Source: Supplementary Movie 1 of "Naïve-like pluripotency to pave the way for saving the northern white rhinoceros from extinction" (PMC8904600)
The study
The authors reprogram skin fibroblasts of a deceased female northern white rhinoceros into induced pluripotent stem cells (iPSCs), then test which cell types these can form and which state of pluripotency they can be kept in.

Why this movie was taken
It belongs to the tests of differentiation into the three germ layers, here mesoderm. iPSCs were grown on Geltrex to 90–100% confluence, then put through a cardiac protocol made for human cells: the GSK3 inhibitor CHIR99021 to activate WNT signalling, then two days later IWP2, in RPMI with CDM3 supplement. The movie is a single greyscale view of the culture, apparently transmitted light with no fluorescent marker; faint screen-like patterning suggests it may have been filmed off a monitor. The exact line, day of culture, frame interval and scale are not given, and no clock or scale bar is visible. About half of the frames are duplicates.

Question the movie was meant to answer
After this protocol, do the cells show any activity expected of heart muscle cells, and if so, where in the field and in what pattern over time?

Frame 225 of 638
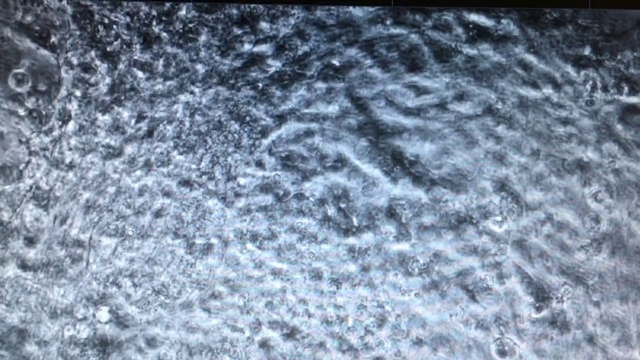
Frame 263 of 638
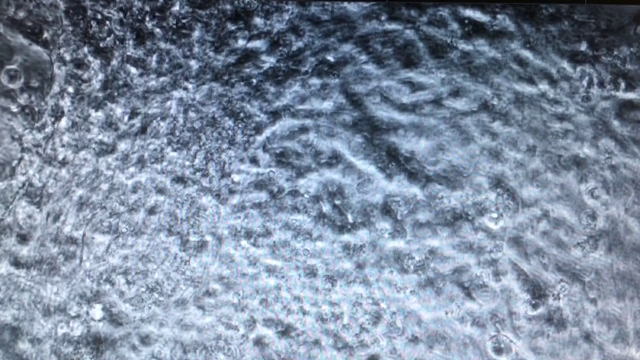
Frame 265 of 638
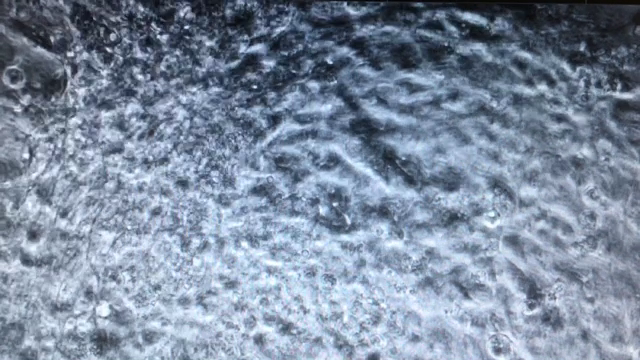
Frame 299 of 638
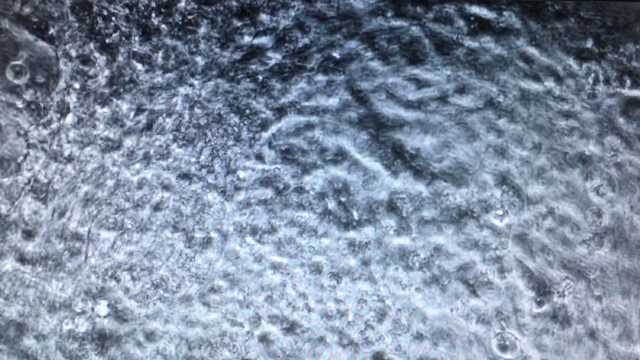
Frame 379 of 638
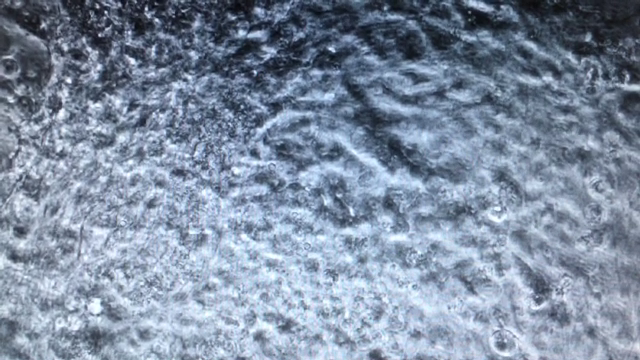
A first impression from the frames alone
Each sampled beat produces the same relief change at the furrow, although the ridge side was read as passive. Seen in frames: in the beat frames 164, 265, 273, 346, 573 and 582, the dark node midway along the furrow thickens, the lower furrow narrows to a straighter band beside the ridge, and a separate dark hollow appears beyond its lower end. The neighbouring rest frames 263, 299, 328, 571 and 600 show a longer, more continuous furrow and no separate hollow. The 263/265 and 571/573 pairs show the switch within two frames. Inference: a fold that is only pulled toward a contracting neighbour might be expected to open or slide, but this one deepens locally. The ridge or its base may contain muscle, or the thick sheet may buckle or tilt out of plane. The earlier in-plane estimate of about 1% or less beyond the ridge would miss vertical movement. Shading depends on focus and light direction, so depth is not measured.

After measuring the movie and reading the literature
Rhino heart tissue repeats one fold change each beat
In one dish of beating heart tissue grown from rhinoceros stem cells, all six filmed beats produce the same change in light and dark at a fold beside the main contracting patch, and at one spot just beyond the fold sideways sliding and simple blur do not account for it.

What cannot be settled comes first: there is no focal stack, side view or muscle stain of this field, and only one movie. Depth and cell identity are therefore untested.

The culture beats. After removing hand-held camera motion, six discrete contractions appear, starting at frames 67, 163, 265, 343, 493 and 573, at irregular intervals. The largest shift and shortening are in the granular tissue on the left.

The first reader's observation is right in the main. In 6 of 6 beats the furrow region changes in nearly the same way: maps from different beats correlate at 0.93-0.98 and are about ten times stronger than rest-to-rest differences. The hollow beyond the lower end about doubles its darkness and the lower furrow narrows from 16.4 to about 14.5 px in 6 of 6. Two details need correcting. The node's dark core deepens, clearly in 5 of 6, but the node does not widen. The hollow is not created from nothing: a shallow dip at rest deepens, and the gap beside it does not brighten.

Is this more than sliding? At the hollow, yes. With the beat registered on fine cell texture, a darkening of -0.55 to -0.62 remains in 6 of 6 beats, against -0.03 to -0.09 at rest. In-plane motion alone gives -0.03 and added blur -0.06, while a planted dark patch was recovered. That points to tilt, bending or thickening, by inference. At the node and lower furrow the residual is ordinary for the field, so deepening of the furrow itself is not shown. A mild field-wide loss of sharpness during beats means some defocus or motion blur is present.

Does it mean muscle in the ridge? It is not needed. Area shortening falls from about 7% in the granular patch to 3.5% at the ridge's left end, 1.5% in the furrow box and about zero beyond, and about ten other right-half spots change shade as strongly. The simplest reading is an uneven, attached sheet pulled and tilted by a strong neighbour. Against that, the ridge's left end does shorten, and the furrow's shading is complete while granular motion is still building, though one sample is too coarse to order them. Local muscle stays possible.

The paper reports only beating, first as small clusters, and stains an isolated cell. Three-dimensional beating of human clusters (nearest paper, PMC10643565) and stretching of weaker cells by stronger ones (PMC9299844) are in print. What is left is one clean, repeatable example of known mechanics in a new species.

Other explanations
1. Muscle in or under the ridge or furrow (about 20%). For: furrow shading reaches full size in the first sampled frame while granular motion is at 0.53-0.64 of peak, and the ridge's left end shortens 3.5%. Against: area change at node, furrow and hollow is only +0.3 to -1.5%. One-sample timing cannot order events, and shading need not scale with displacement. Deciding test (staining, fast focal stacks) cannot be run here.
2. Sideways motion of unchanged relief as the whole explanation (about 5%). For: it may be most of the change at node and lower furrow. Against: the hollow residual in 6 of 6 beats, larger than 99.6-99.9% of right-half pixels in each beat, and near zero in the in-plane synthetic. The hollow was chosen after looking, so that rank is not a fair significance test.
3. Focus change (about 10%). For: fine sharpness falls 7-12% at the furrow during the fast phase and similarly at bottom right, so some field-wide defocus or motion blur is likely. Against: Gaussian blur reproduces almost none of the hollow, and a uniform defocus model of either sign (Laplacians) explains under 1% of the residual (that model had no positive control). Axial tissue movement through focus is not excluded and would itself be vertical motion.
4. Camera shake, moiré, exposure, duplicate frames (under 1%): 6 of 6 beats at different camera positions with a quiet rest control.

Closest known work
Nearest: PMC10643565 (opened), label-free multifocal brightfield of human hiPSC-cardiomyocyte clusters. Same: beating clusters are three-dimensional, and measured contraction varies with depth and angle. Differs: hydrogel clusters; no fold or shading pattern in the parts read.
PMC9299844 (opened): hiPSC-CM monolayers on rigid plastic; its model has strongly activated cells shorten while weaker neighbours stretch. Same: uneven motion across one attached sheet. Differs: contraction profiles, not relief, in the passages read.
PMC7511828 (opened): motion vectors in hiPSC-CM sheets; the centre may be passively stretched. Differs: no relief or folds in the passages read.
PMC5805275 (MUSCLEMOTION) and PMC6018151 (buckling of contractile actomyosin sheets): listings only, not opened.
Left as new: only the specific case, a repeatable beat-locked shading change at a fold in one rhinoceros culture.

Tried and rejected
- Whole-frame projective camera fit during beats: it absorbs tissue motion, so pre/post-beat interpolation plus the bottom-right corner was used. That corner is not proven static; displacements are relative to it, strains are not affected.
- Dense smooth optical flow: matches the beat to rest with r 0.95-0.98 near the furrow. This counts partly against an out-of-plane reading, but such flow can absorb shading, so fine-texture registration replaced it.
- Onset order: one sampled frame is too coarse.
- Node widening and a brightened gap making the hollow separate: not found.
- Furrow as a unique site: rejected.
- Uniform defocus of either sign: R² 0.007, but without a positive control.
- Hz and micrometres: no clock or scale.

